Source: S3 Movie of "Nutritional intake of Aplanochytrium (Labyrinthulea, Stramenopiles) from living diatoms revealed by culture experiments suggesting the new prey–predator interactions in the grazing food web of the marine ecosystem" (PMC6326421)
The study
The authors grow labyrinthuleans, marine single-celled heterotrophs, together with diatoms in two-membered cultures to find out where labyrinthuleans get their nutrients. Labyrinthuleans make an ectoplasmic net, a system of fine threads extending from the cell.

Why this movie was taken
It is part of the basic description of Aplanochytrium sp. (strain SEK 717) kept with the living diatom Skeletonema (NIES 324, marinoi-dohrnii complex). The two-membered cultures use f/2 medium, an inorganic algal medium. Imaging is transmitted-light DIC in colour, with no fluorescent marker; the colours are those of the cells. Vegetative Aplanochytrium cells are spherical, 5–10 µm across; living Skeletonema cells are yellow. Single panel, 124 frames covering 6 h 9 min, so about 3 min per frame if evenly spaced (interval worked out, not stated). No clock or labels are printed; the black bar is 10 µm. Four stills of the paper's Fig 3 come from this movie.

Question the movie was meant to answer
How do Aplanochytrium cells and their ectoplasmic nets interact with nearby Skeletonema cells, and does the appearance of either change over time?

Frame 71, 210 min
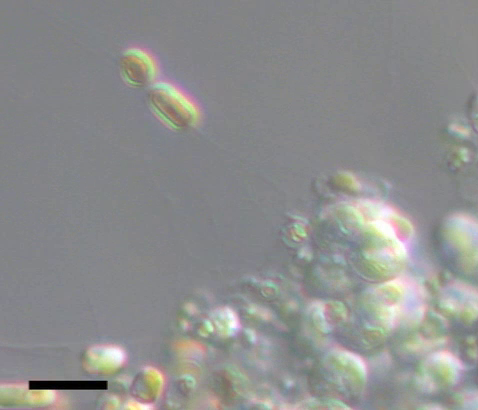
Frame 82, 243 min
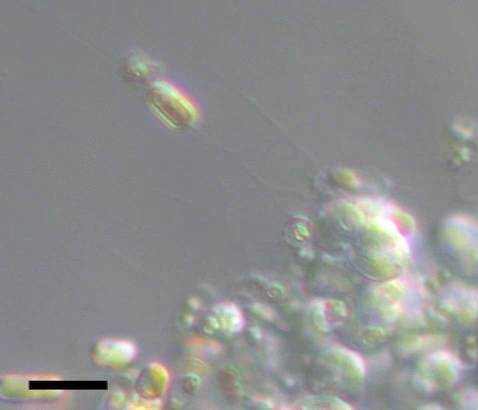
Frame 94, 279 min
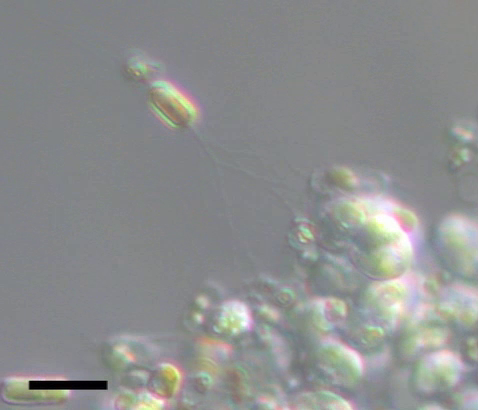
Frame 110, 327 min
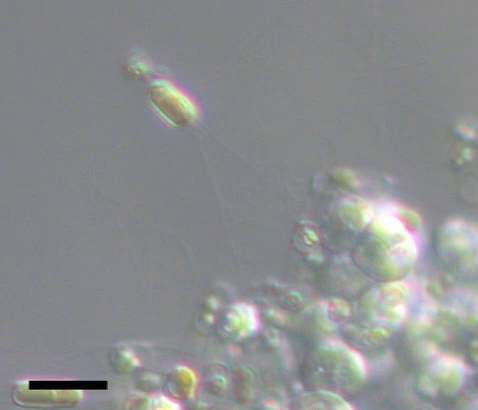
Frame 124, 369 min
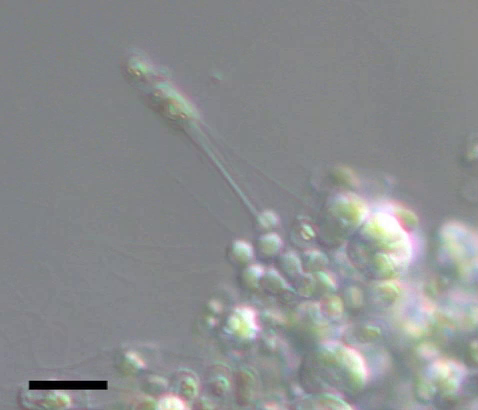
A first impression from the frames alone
A net strand seems to re-aim and reinforce toward the future sphere-release site before the spheres appear. Up to about 336 min the inner sister's strands fork at several angles, toward the broken rod, the dead edge sphere and the lower aggregate. By 345-357 min one straight, high-contrast strand, showing as two parallel lines, dominates and ends where the first pale spheres appear at 363-366 min. At 369 the foremost sphere sits at its near end. The notes treat the thickening mainly as a prelude to diatom death. It may instead, or also, be part of Aplanochytrium reproduction: the dividing cell or its daughters could rebuild the net into a track toward prey before dispersing. Simple refocusing onto one strand is the main alternative.

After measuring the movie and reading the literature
Feeding thread thickens, then young cells follow it
In one event, a thread from a clump of predatory marine microbes to a diatom swung round and strengthened 12–21 minutes before young cells appeared at its base and moved along its line to the diatom; whether the strengthening has anything to do with reproduction is untested, and thickening of threads on food is already known.

First, what could not be tested: the owner of the thread cannot be traced in a single focal plane, no parent cell is seen dividing in S3, and only a few releases could be compared. A link between thread and reproduction is therefore neither shown nor excluded.

Aplanochytrium feeds through net threads stuck to diatoms and reproduces by releasing gliding aplanospores. Late in S3, one thread to an isolated diatom swings from about 69° to 50° (frames 110–119) while its brightness rises from about 2 to 9 grey levels over noise of 1.1–1.5. The sister thread stays at 2.2–4.3 and the diatom neither moves nor loses focus. Clear spheres follow at frame 123, 12–21 min later. This is one measured event. Earlier threads to the same diatom reached 4.4 and faded with no release there, so visibility varies anyway.

S1 contains the same event and continues it (correlation 0.966–0.980). The foremost detected sphere is 115 px from the diatom at frame 203, 40 px at 206 and 16 px at 208, and spheres then lie beside the dead pair. Identities were not tracked and the bars of S1 and S3 disagree.

The comparisons are few and mixed. At the right edge of the same aggregate, threads are visible before the first cell and a train follows, by eye only; my measure there failed. In the one S4 release examined, the line scores at most 1.7 in frames 22–33 and 9.9 by frame 40, held by what appears to be an already free sphere; but the window is limited and no prey lay directly ahead earlier. In S2 a prey thread strengthens with no release in sampled frames, though focus changes too.

My reading (0.65, inferred) is ordinary strengthening of a prey-attached thread by cells at the aggregate edge, perhaps hidden young cells, which then travel along it. Preparation by a sporangium before release remains possible (0.15), as does a neighbour's thread (0.15).

The paper's Fig 3c legend reports the nets growing and becoming more visible, and its Discussion separately cites earlier work on nets thickening on food. Fig 3c,d even show the spheres, unlabelled. In the passages read it does not mention the swing, the order, or the travel to the diatom. Four searches found no closer report. Figs 2, 5 and S2 Fig were read by legend only.

The deciding test is z-stacks tracing thread bases before many releases, with and without prey ahead.

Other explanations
1. Sporangium, or daughters before emergence, re-aim the net toward prey (the reader's interpretation). For: 12–21 min lead in 1 measured event; base coincides with release site; 1 further sequence by eye at the S1 right edge. Against: 1 examined release (S4) without it; strand strengthening without release in S2; in the right-edge event the leader at 182–183 looks like a single larger cell, others following at 192–200. About 0.15.
2. A vegetative neighbour owns the strand, and the spheres merely follow it. For: strands had reached this diatom for hours; base hidden. Against: close coincidence of base and release site. About 0.15.
3. Refocus onto an existing thick strand. Against: diatom sharpness and sister strand barely change; intermediate angles. About 0.05; not excluded for the hidden base.
4. Drift or compression. Rejected.

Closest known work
Nearest opened: PMC6326421 (the source). Same: the strand growing more visible before diatom shrinkage, in this very event; aplanospores described as gliding. Left as new: the measured swing and 12–21 min order before visible spheres in 1 event, and the spheres' travel along that line to the diatom. PMC13685785 (passages opened): nets adhere to algae and form aggregates; the passages returned have nothing on release. PMC12221091 (abstract only; not opened): settling thraustochytrid zoospores make nets. Iwata & Honda 2018: known only through the source's citation, not opened. Four searches found no closer report; older Labyrinthulea work is poorly covered.

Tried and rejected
Refocus, drift and compression. Template matching at fixed scale failed or was inconclusive until scale was searched. Edge-sphere registration unreliable before about frame 108. Right-edge strand score is dominated by the rod edge: 4.8 at frame 146, 6.2–8.1 later and 2.0 at 183, so it neither shows nor excludes strengthening; only images are used. S4 line score covers only a window well below the sporangium. S2 score takes the best line in a search area and does not follow one identified strand. S4-to-S1 registration only 0.345: whether S4 is the S1 sporangium is unproven, so S4 is not claimed as an independent culture. 'Two parallel lines' not treated as two strands.

